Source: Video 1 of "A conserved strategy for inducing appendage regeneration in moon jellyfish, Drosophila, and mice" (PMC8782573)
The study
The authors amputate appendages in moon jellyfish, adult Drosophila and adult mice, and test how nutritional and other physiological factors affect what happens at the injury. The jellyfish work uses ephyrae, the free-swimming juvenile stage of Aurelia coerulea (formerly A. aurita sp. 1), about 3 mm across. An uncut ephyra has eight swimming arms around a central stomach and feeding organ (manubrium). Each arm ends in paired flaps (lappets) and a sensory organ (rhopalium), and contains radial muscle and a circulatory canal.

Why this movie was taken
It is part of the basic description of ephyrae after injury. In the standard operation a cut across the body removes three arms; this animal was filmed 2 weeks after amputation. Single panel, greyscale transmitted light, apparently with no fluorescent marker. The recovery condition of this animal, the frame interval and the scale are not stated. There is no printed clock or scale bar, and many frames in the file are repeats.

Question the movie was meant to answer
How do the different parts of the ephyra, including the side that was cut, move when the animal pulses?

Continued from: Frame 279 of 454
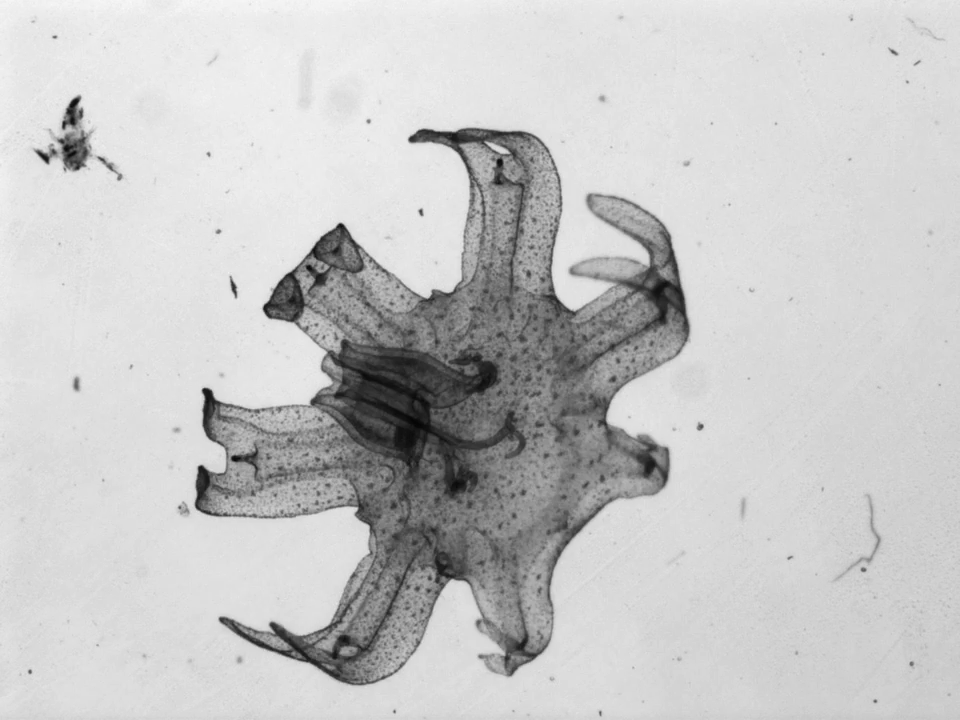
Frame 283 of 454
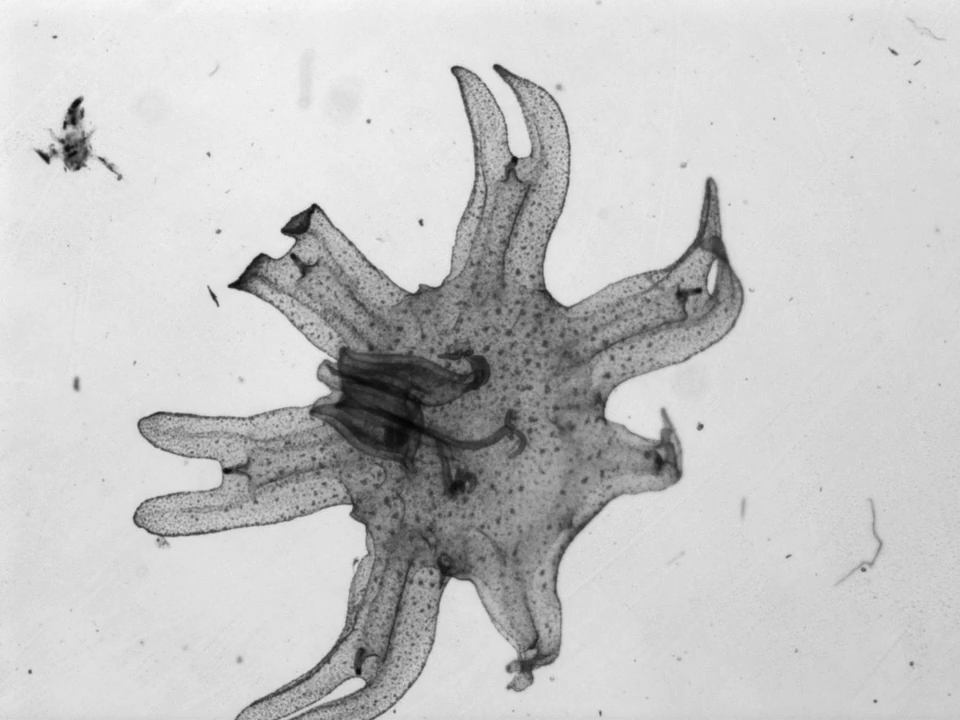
The ephyra repeats its recovery sequence: with the disc already flat, the unbending moves out into the arm ends, as expected if mesoglea recoils once muscle has let go. The arm facing away from the cut flips both lappets fully open, and the next long arm along from the cut uncrosses its lappets and extends them. The two long arms flanking the cut also swing outward, though the lappets of one still overlap.

The arm near the manubrium again keeps both lappet ends folded, just as after the first pulse. A laggard that repeats suggests a lasting property of that arm, such as softer tips or interference from the manubrium, rather than the chance fold I favoured earlier.

On the cut side, one short arm again flicks its slender process outward, while the other lengthens slightly with its tips still crumpled. The regrown tissue thus recoils in much the same way on each pulse, but this says nothing new about its own muscle.

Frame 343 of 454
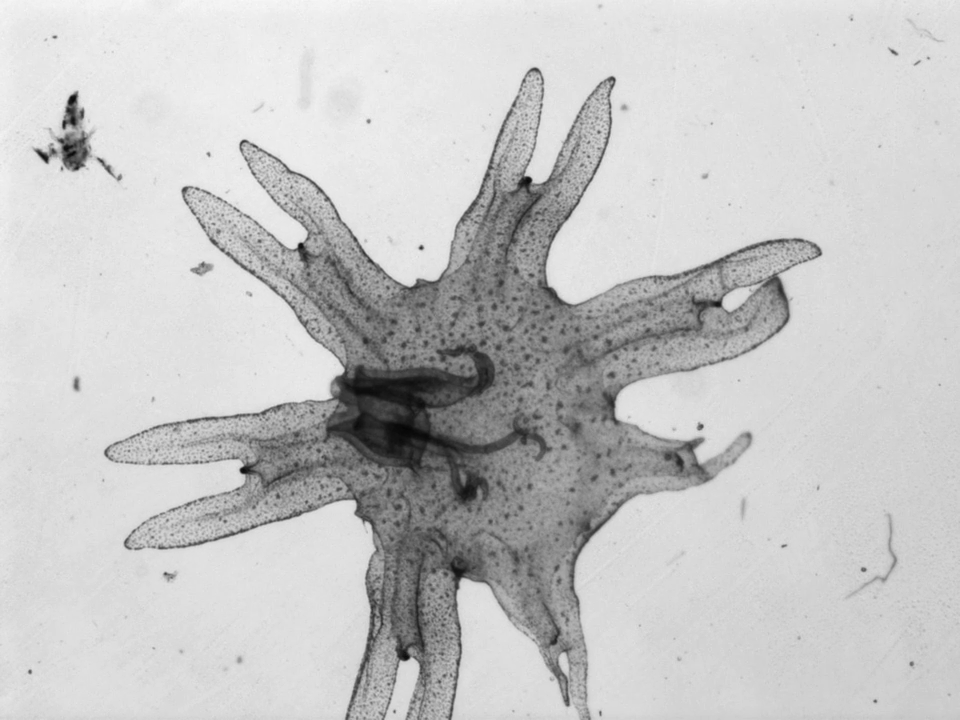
The ephyra completes its second recovery and then rests with its arms spread, as expected if mesoglea has spent its recoil and no pacemaker has yet triggered another stroke. The arm near the manubrium opens both lappets early, the long arms beside the cut uncross theirs, and then only slight straightening and sway remain. The rest has already outlasted the whole interval between the first two strokes. On one arm flanking the cut, a single lappet keeps its bent tip even at rest, as it did after the first pulse. That now suggests a lasting bend in the tissue more than unfinished recoil.

On the cut side, one short arm swings its long slender process outward beside a stubby partner, while the other uncrumples more slowly into two narrow, unequal processes. The fully spread margin between them shows no third arm, so replacement still looks partial. The rhopalia of the five original arms span about 220°, where five neighbours among eight even arms would span 180°. Cut Aurelia ephyrae can re-space their arms by the force of their own pulsing (PMC8156412), so this animal may have partly closed its gap that way as well as regrowing; an uneven or naturally non-eight-armed start cannot be excluded. This passive-looking opening does not reveal whether the short arms have muscle.

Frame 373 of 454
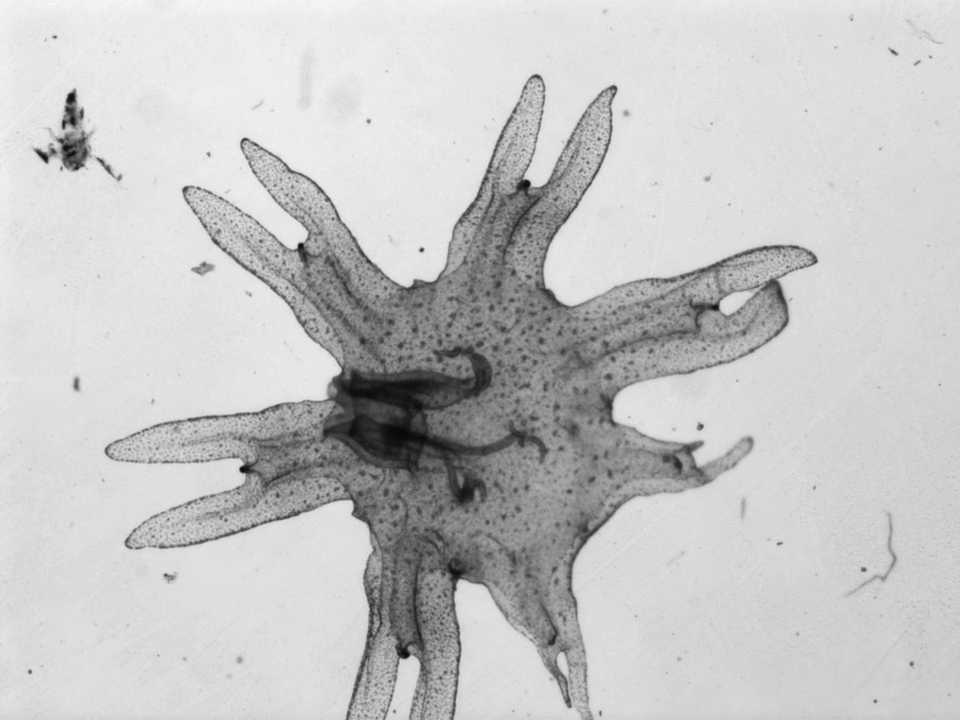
The ephyra stays at rest between pulses, with no pacemaker-driven stroke: the disc remains flat, no crease rings the stomach, and all arms stay spread. The long arm beside the cut and the next one along draw in very slightly at their tips. This drift is far slower than either power stroke, so it is more likely settling, a small tilt or weak muscle tone than the start of a pulse. The manubrium's lips also shift a little without any body contraction, perhaps by their own slow muscle or just by sagging.

The bent lappet beside the cut keeps its bend throughout, which strengthens the case for a lasting feature of that tissue over delayed recoil. Both short arms hold their unequal paired tips and do not twitch alone. Their resting form therefore looks stable, but quiet tissue cannot show whether they contain working muscle; that needs another stroke.

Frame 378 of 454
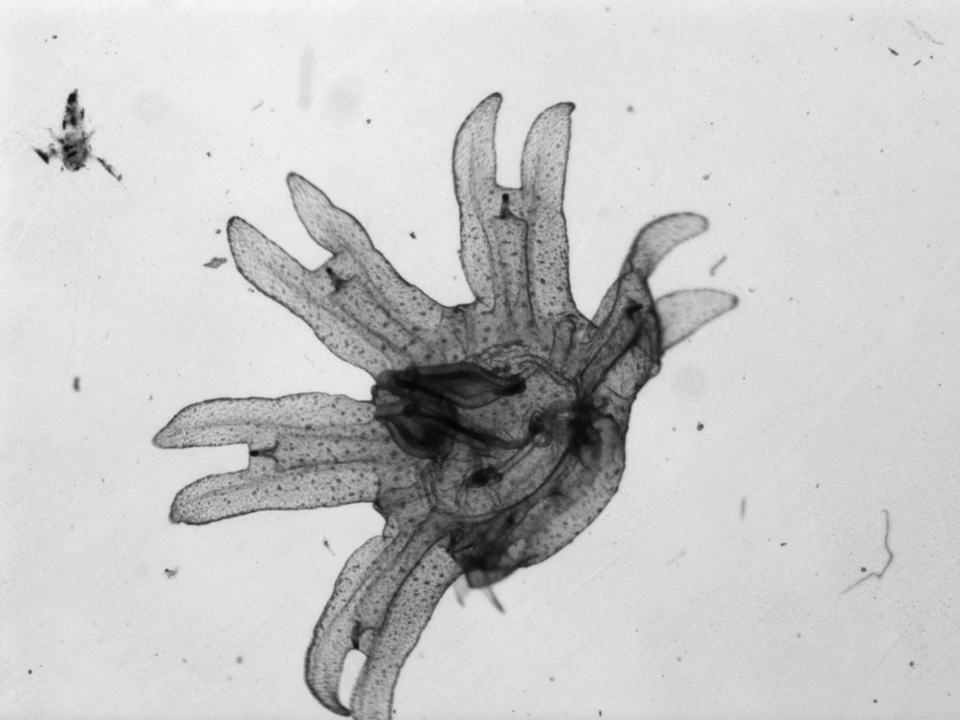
The ephyra fires a third power stroke, and the side that was cut is again the most folded. The stomach is ringed by a sharp crease that continues across the cut margin, with small radial puckers outside it. This fits circular muscle shortening in a band that includes the healed side.

The cut margin has rolled over the disc, carrying both short arms inward. The slender tips of one trail outward, as do the lappets of the folded long arm beside it, consistent with drag on thin ends. The arms facing away are only slightly bent, and with the manubrium they shift toward the cut side, again suggesting uneven thrust.

In Aurelia the motor nerve net conducts at 45 cm/s to 1 m/s, which would cross so small a body within milliseconds, so nerve delay alone hardly explains the lead. Softer or less loaded tissue on the cut side could. So could a turn, because in most scyphozoans the inner side of a turn contracts earlier and more strongly, usually from a rhopalium there (PMC6999044). A lead by the same side three times fits either, and the movie cannot choose between them. Muscle within the short arms is still unproven.

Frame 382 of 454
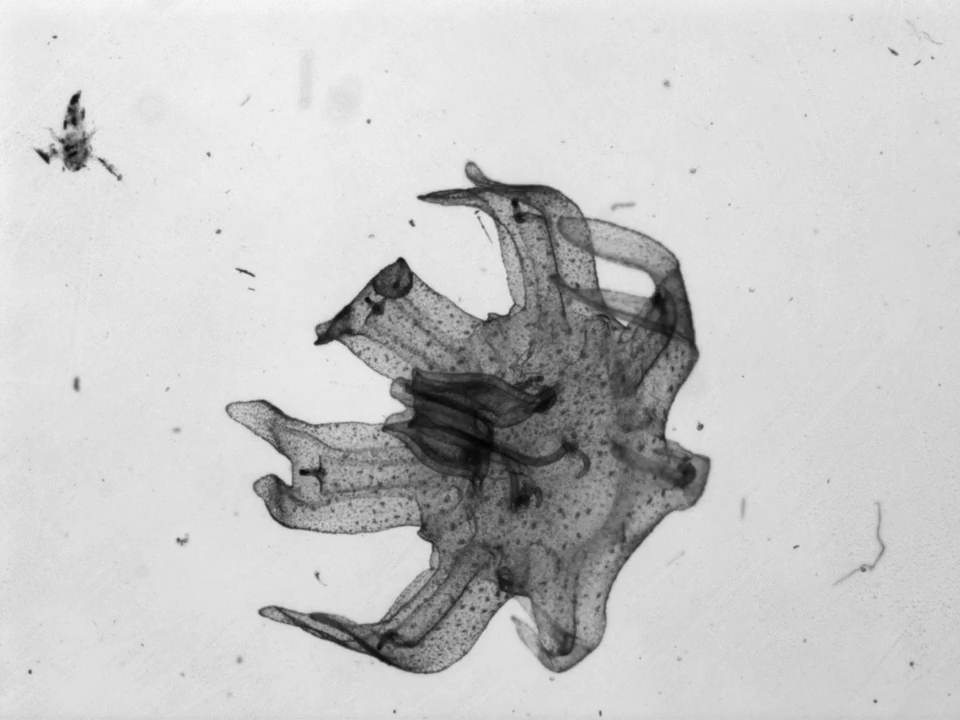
The ephyra has let go of its third power stroke, and its disc has recoiled first. The stomach crease and radial puckers are gone and the cut margin has unrolled from over the disc, as expected when circular muscle relaxes and bent mesoglea springs back within a few frames.

The arms facing away from the cut, nearly straight at the last note, now have strongly curled ends, one with both lappets folded over at its rhopalium. Frame 378 therefore probably caught an unfinished stroke, so their slight bending then was not their full response. The long arm beside the cut again swings its base out while its lappets point inward.

Both short arms reopen from the base, and their slender tips, at least one of which trailed outward during closure, now fold back toward the disc. This reversal matches the original lappets and suggests regrown tips bend passively under drag; it does not rule out muscle at their bases.

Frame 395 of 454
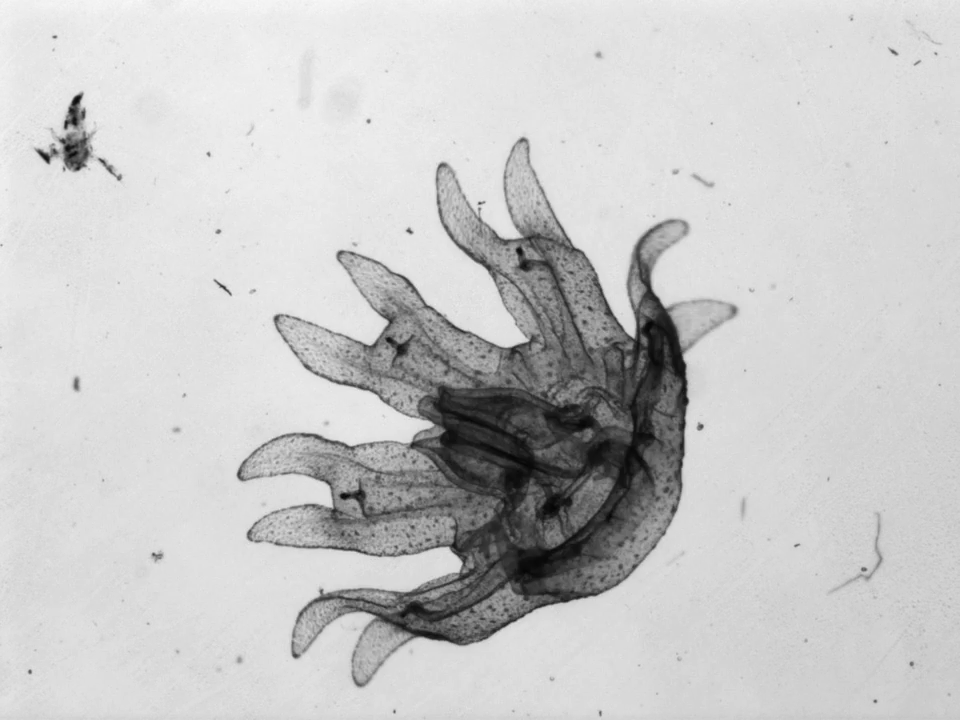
The ephyra fires a fourth power stroke before its third recovery is complete. The disc was already flat and the arms were extending, but the arm whose lappets had both folded over at its rhopalium had unrolled only one, and several other tips were still bent. The long rest seen earlier is therefore not a required part of the cycle. The rhythm is irregular: the second stroke began 8 camera images after the first, the third 25 after that, and this one only 4 later. A pacemaker that varies its own pace, or sensory input changing it, could do this.

Circular muscle now creases the stomach, and the cut margin has rolled far over the disc, taking both short arms with it. The long arms flanking it fold deeply while their lappets flare outward. The arms facing away bend less and shift with the manubrium toward the cut side. The lappet that was still curled now points outward, probably flipped by stroke drag before its own recoil finished. Strong folding of the healed margin thus repeats, but overlap hides whether the short arms contract themselves.

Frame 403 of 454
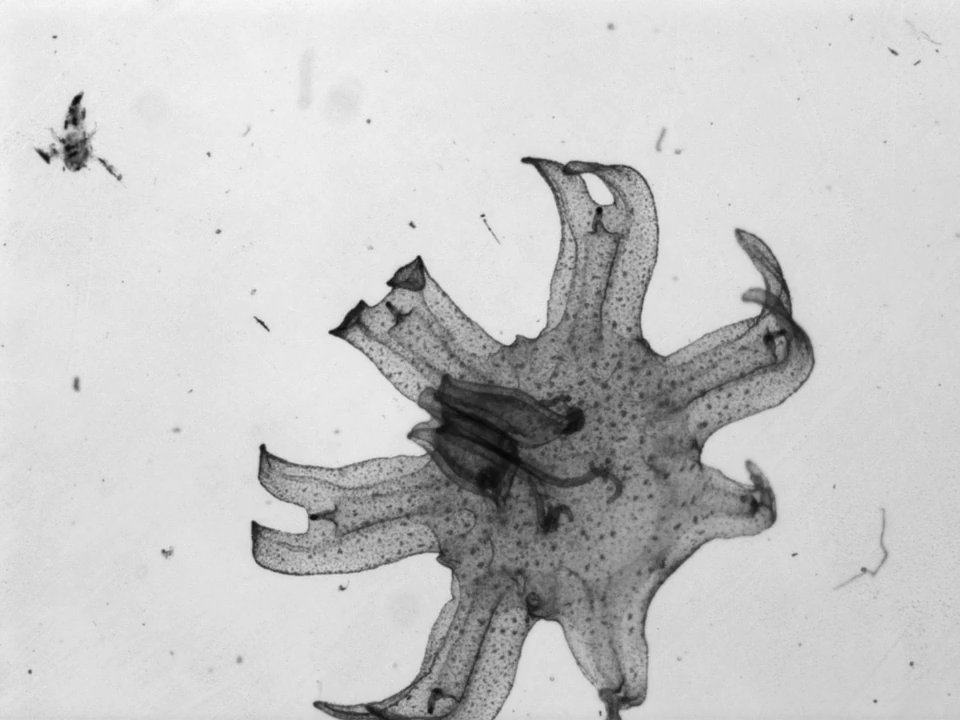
The ephyra relaxes from its fourth power stroke and repeats the order of recovery, disc before tips, even though this pulse interrupted the last recovery. Circular muscle has let go, so the stomach crease vanishes and mesoglea flattens the disc and cut margin first. The long arms beside the cut then swing out, while lappets that trailed outward curl toward the mouth and only partly unroll, as drag would produce. The early pulse therefore did not visibly impair recoil.

The arms facing away, nearly straight at frame 395, now have hooked or folded ends, so that frame may have caught an unfinished stroke and understated their bending.

Both short arms open from the base as their folded slender tips begin to swing outward. One shows a distinct dark spot between its tip processes, where the original arms carry a rhopalium. This strengthens the case for a regrown sensory organ, though not for pacemaker function. The opening still does not show muscle within the short arms.

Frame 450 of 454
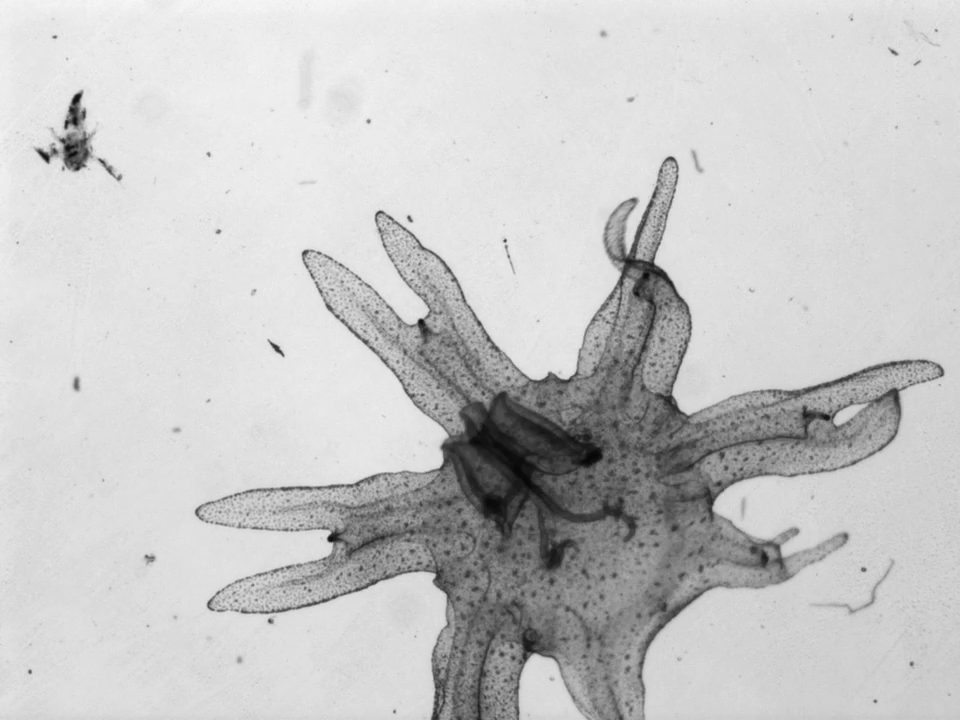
The ephyra fires a fifth power stroke only four camera images after the fourth, again before its tips have finished unrolling. The whole body closes, with the stomach creased, the cut margin rolled over the disc, and even the arms facing away bent deeply with lappets flared outward. This closure is too far along when it appears to show which side led. Recoil then repeats, disc before tips, and the arms come to rest spread, the body having shifted again toward the cut side.

Next, nine images after that stroke, the second long arm from the cut bends sharply within a single image, drawing in its rhopalium and throwing one lappet across the other. Puckers at its base and its neighbour's, reaching the margin near the cut, suggest shortening radial and circular muscle. The manubrium tips toward this arm too, but it also tipped at the start of the first stroke. No crease rings the stomach and the cut margin stays flat, unlike the opening images of the first three strokes. The arm's own rhopalium may have fired first, or this may be a local arm bend, perhaps like a feeding flexion, and not the start of a swimming pulse.

The visible short arm stays extended, with paired tips and a dark spot. The long arm therefore moves without it here, and muscle within the short arms remains unproven.

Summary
This ephyra swims by contracting subumbrellar muscle and then recoiling, probably through elastic mesoglea after a rhopalial pacemaker triggers the motor nerve net. It first opens arms held bent toward the mouth, so slowly (54 camera images, to frame 232) that fading muscle tone explains it better than recoil from a stroke. Five full strokes follow, first seen at frames 236, 270, 378, 395 and 412. In each, the stomach creases and the margin folds toward the mouth side while thin tips trail. A stroke fills only one or two images; the disc then flattens within one or two more, and the lappets unroll later with their bend reversed, as drag would produce. After the first two strokes, recovery takes about five or six images, roughly a tenth of the opening slow release. Strokes begin 8, 25, 4 and 4 images apart, with a long rest around 343–373, and the strokes at 395 and 412 interrupt recovery, so rhythm is irregular. At 450 one original arm bends while the others stay mostly spread. Five original arms and two short, paired-tipped arms persist throughout. The file repeats each image evenly, so relative timing holds, but it cannot be converted to seconds.

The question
The movie answers this partly. It clearly shows the cut side moving with the rest: its margin folds in all five strokes and reopens with the disc (245, 279, 382, 403, 416). In the first images of the first three strokes (236, 270, 378) it folds while the arms facing away are still spread, and in the first it starts to unroll while long arms are still closing (240). The crease crossing the healed margin at 236 and 378 suggests that its disc muscle contracts. Both short arms fold in and recoil; one bends sharply at 270, but the disc edge beside it folds at the same moment. Their slender tips appear to trail passively. Overlap, tilt and absence of a muscle marker leave contraction within the short arms unproven, and one animal cannot show how typical this is.

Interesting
1. The short arms carry unequal paired tips, and one has a dark spot in its notch (343, 403, 450), so arm pattern, perhaps including a rhopalium, may form before full size. The five original arms also span about 220° where five of eight even arms would span 180°. Cut Aurelia ephyrae are known to re-space arms by the force of pulsing (PMC8156412), so regrowth and re-spacing may have combined here. Confidence is moderate for pattern, lower for a rhopalium and for re-spacing; remnants of incompletely removed arms or an uneven start are possible. Daily imaging from the cut, with sensory-cell, muscle and nerve staining, would test this.

2. The cut margin leads or folds most in most strokes, and the body shifts toward it, by roughly an eighth to a fifth of the disc's width per stroke. Thinner or softer tissue could bend more under similar muscle force, a nearby pacemaker could lead, or the animal could be turning that way, since the inner side of a turn contracts earlier and more strongly in most scyphozoans (PMC6999044). The asymmetry is fairly sure, the cause is not. High-speed filming of free-swimming animals, stiffness measurements and removal of individual rhopalia would separate these.

3. One original arm bends almost alone at 450, and several arms release a bent posture very slowly at the start. Both suggest local or sustained control distinct from the whole-body stroke, perhaps like feeding flexion. Confidence is low, because a pulse could be starting at 450 and nothing reports muscle activity. Longer filming with calcium imaging and food stimuli would test it.

